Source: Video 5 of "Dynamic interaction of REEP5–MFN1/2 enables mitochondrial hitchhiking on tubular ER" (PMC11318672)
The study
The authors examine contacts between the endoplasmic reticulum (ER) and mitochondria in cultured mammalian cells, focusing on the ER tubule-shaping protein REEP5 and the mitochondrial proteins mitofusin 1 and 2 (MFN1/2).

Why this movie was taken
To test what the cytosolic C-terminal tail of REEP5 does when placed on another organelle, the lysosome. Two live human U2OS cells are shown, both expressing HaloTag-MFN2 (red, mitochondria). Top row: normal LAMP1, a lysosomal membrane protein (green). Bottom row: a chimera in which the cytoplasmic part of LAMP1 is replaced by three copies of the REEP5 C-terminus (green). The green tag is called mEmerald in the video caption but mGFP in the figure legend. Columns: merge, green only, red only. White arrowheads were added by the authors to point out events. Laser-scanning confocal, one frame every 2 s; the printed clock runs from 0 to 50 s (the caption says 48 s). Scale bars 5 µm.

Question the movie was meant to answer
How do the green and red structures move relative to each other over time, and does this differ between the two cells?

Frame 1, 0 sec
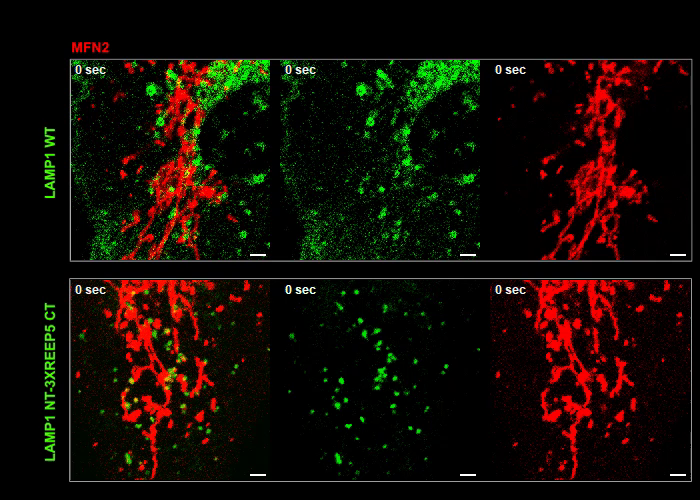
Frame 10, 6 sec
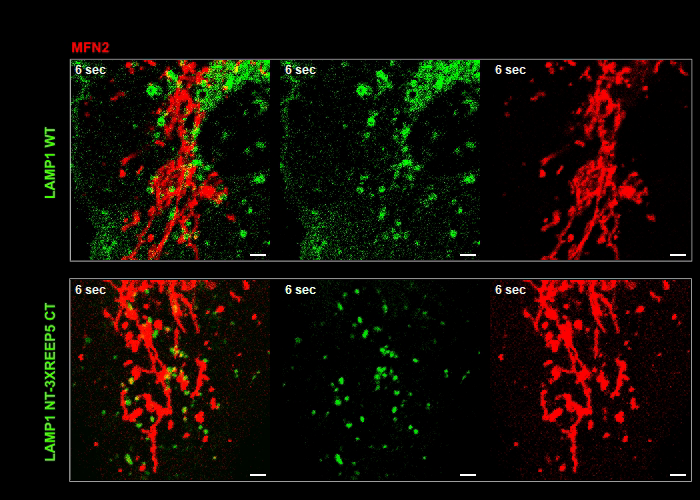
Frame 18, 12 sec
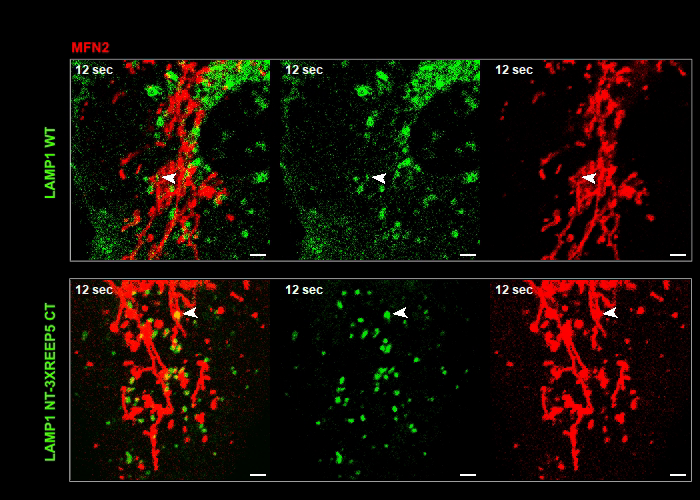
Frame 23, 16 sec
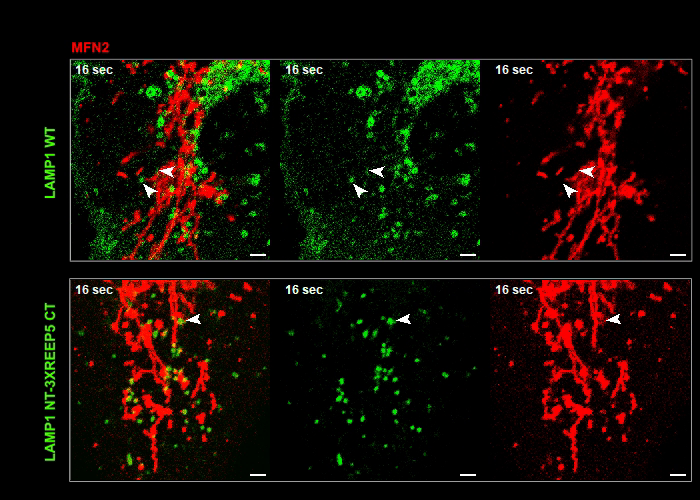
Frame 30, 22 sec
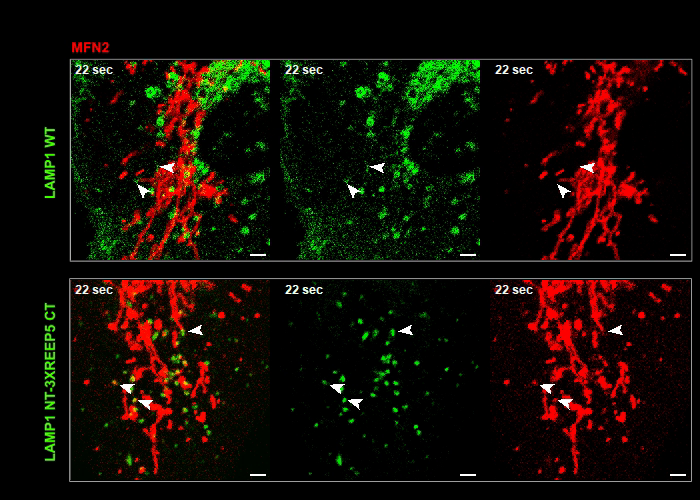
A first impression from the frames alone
REEP5-tail lysosomes carry their own weak MFN2-channel signal even away from visible mitochondria. Seen: many chimera puncta clear of mitochondria have a faint coincident MFN2-channel spot, including travelling ones, while isolated wild-type lysosomes show almost none. Inference: besides crosstalk, the tail could recruit MFN2 directly or retain mitochondrial vesicles or remnants, or HaloTag ligand could persist inside lysosomes after mitophagy. If MFN2 itself is on these lysosomes, some 'lysosome-mitochondrion pairs' would be single organelles, and shared motion would be trivial.

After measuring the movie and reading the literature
Some tail-bearing lysosomes carry a dim mitofusin-channel spot
In one cell whose lysosomes carry the REEP5 tail, lysosomes far from visible mitochondria have a faint signal in the mitofusin channel; most of it is weak enough to be optical crosstalk, while about 5 of 16 measurable tracks are too bright for that and may be tiny mitochondrial pieces beside, on or inside the lysosome.

The deciding controls (chimera without Halo ligand, a matrix marker, raw intensities) are not in this file, so the cause is untested. What can be asked is whether lysosomes carrying the REEP5 tail show mitofusin-channel signal away from mitochondria, and whether crosstalk is enough.

The signal is there, in the single chimera cell shown. Puncta at least 2.8 µm from sizeable red objects have about four times the red of their surroundings (292 detections), in 26 of 26 time points, and it moves with them. It is not on every punctum: about 44% of isolated detections do not clear the null threshold. Isolated lysosomes in the one wild-type cell show almost none, but their red panel is clipped to black, so that comparison is weak.

Eleven of 16 isolated, unsaturated tracks lie on or below a low floor. Green light leaking into the red channel would give this, and red rises with green overall. Recruitment in proportion to tail dose would too, so the first reader's proportionality test cannot separate them. Against leakage, the correlation vanishes among dim puncta and Video 2 shows little red on bright green, in a clipped display.

Five of 16 tracks, possibly four lysosomes, are well above the floor. A single ratio fails strongly, and the same tracks displaced sideways reach that level in only 3.2% of 911 trials. So something beyond leakage is likely in this minority.

Its nature is open. Four of the five coincide with green within about 0.1 µm, but one is offset by 0.17 µm, and the measurement window favours small offsets. They are dimmer than mitochondria. A small tethered mitochondrial fragment is simplest and agrees with the authors; detached fragments are common here, and forced tethering is known to promote fission. A remnant inside the lysosome is plausible because ligand-bound HaloTag survives proteolysis there. Direct capture of mitofusin needs a non-mitochondrial pool and predicts more uniform labelling; I give it 12%.

The paper reports only contact and co-movement (Fig. 2D-E); reviewed passages and Source Data FS2 add nothing. No other movie has these lysosomes, so repetition is untestable.

In short: a real feature of one displayed cell, mostly explicable by crosstalk, with an unexplained minority. It gives no ground to reinterpret the authors' 15-cell co-movement count.

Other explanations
1. Crosstalk alone. For: floor rising with green. Against: one ratio fails at unsaturated green (chi2 508/15); 5 of 16 high versus 3.2% for shifted tracks. About 15%.
2. Tail recruits MFN2 in cis on the lysosome, or captures MFN2-bearing vesicles. For: the paper shows tail-MFN2 binding; 4 of 5 high tracks coincide within 0.11 µm. Against: needs a non-mitochondrial MFN2 pool (established knowledge that MFN2 is membrane-anchored); predicts uniform labelling, yet ratios vary several-fold; track 160 is offset. About 12-15%.
3. Ligand-bound HaloTag remaining in lysosomes after mitophagy. For: ligand-bound HaloTag resists lysosomal proteolysis (PMC9385206); variable, dim, persistent. Against: expected in wild type too, not seen there, though clipping could hide it. About 25% of the minority, counted in the 70%.
4. Small mitochondrion tethered beside the lysosome (authors' view). For: many detached fragments; track 160 offset. Against: dim and mostly coincident. About 45% of the minority, counted in the 70%.
5. Wild-type difference is only display. For: wild-type red median 1, chimera 12. Not excluded for the floor; the within-cell tests do not depend on it.

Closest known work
Nearest: PMC11318672 (source, opened): same cells; coincidence read as contact/co-movement; signal on isolated lysosomes not described. PMC9385206 (opened): ligand-bound HaloTag persists in lysosomes; same possible mechanism, no REEP5 tail or MFN2 fusion. PMC9314359 (opened by passages): light-induced LAMP-TOM20 tethering causes mitochondrial fission, so tethering can make small fragments; no MFN2 signal on isolated lysosomes in the passages read. PMC12211564 (opened by passages): endosomal RFFL targets MFN2; different system. PMC11078399 and PMC9076876 (not opened): mitofusins at peroxisomes. Left as new: only the uneven MFN2-channel signal on isolated REEP5-tail lysosomes, in one cell, cause unknown.

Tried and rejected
Wild type as a matched negative control: clipping and different scaling. Variance/mean gain estimate: confounded by clipping and compression. Bleaching: too little change in 50 s. Spot width: low and high groups alike (green 1.17 px; red 1.40/1.46). Arrowhead photometry: nearest-peak assignment ambiguous, so the authors' events were not re-counted. Dim red enrichment on green: kept only as weak support, because crosstalk alone would also produce it. Proportionality as a refuter: dose-dependent recruitment would also be proportional. Offset as proof of a single organelle: biased by the window and below resolution.

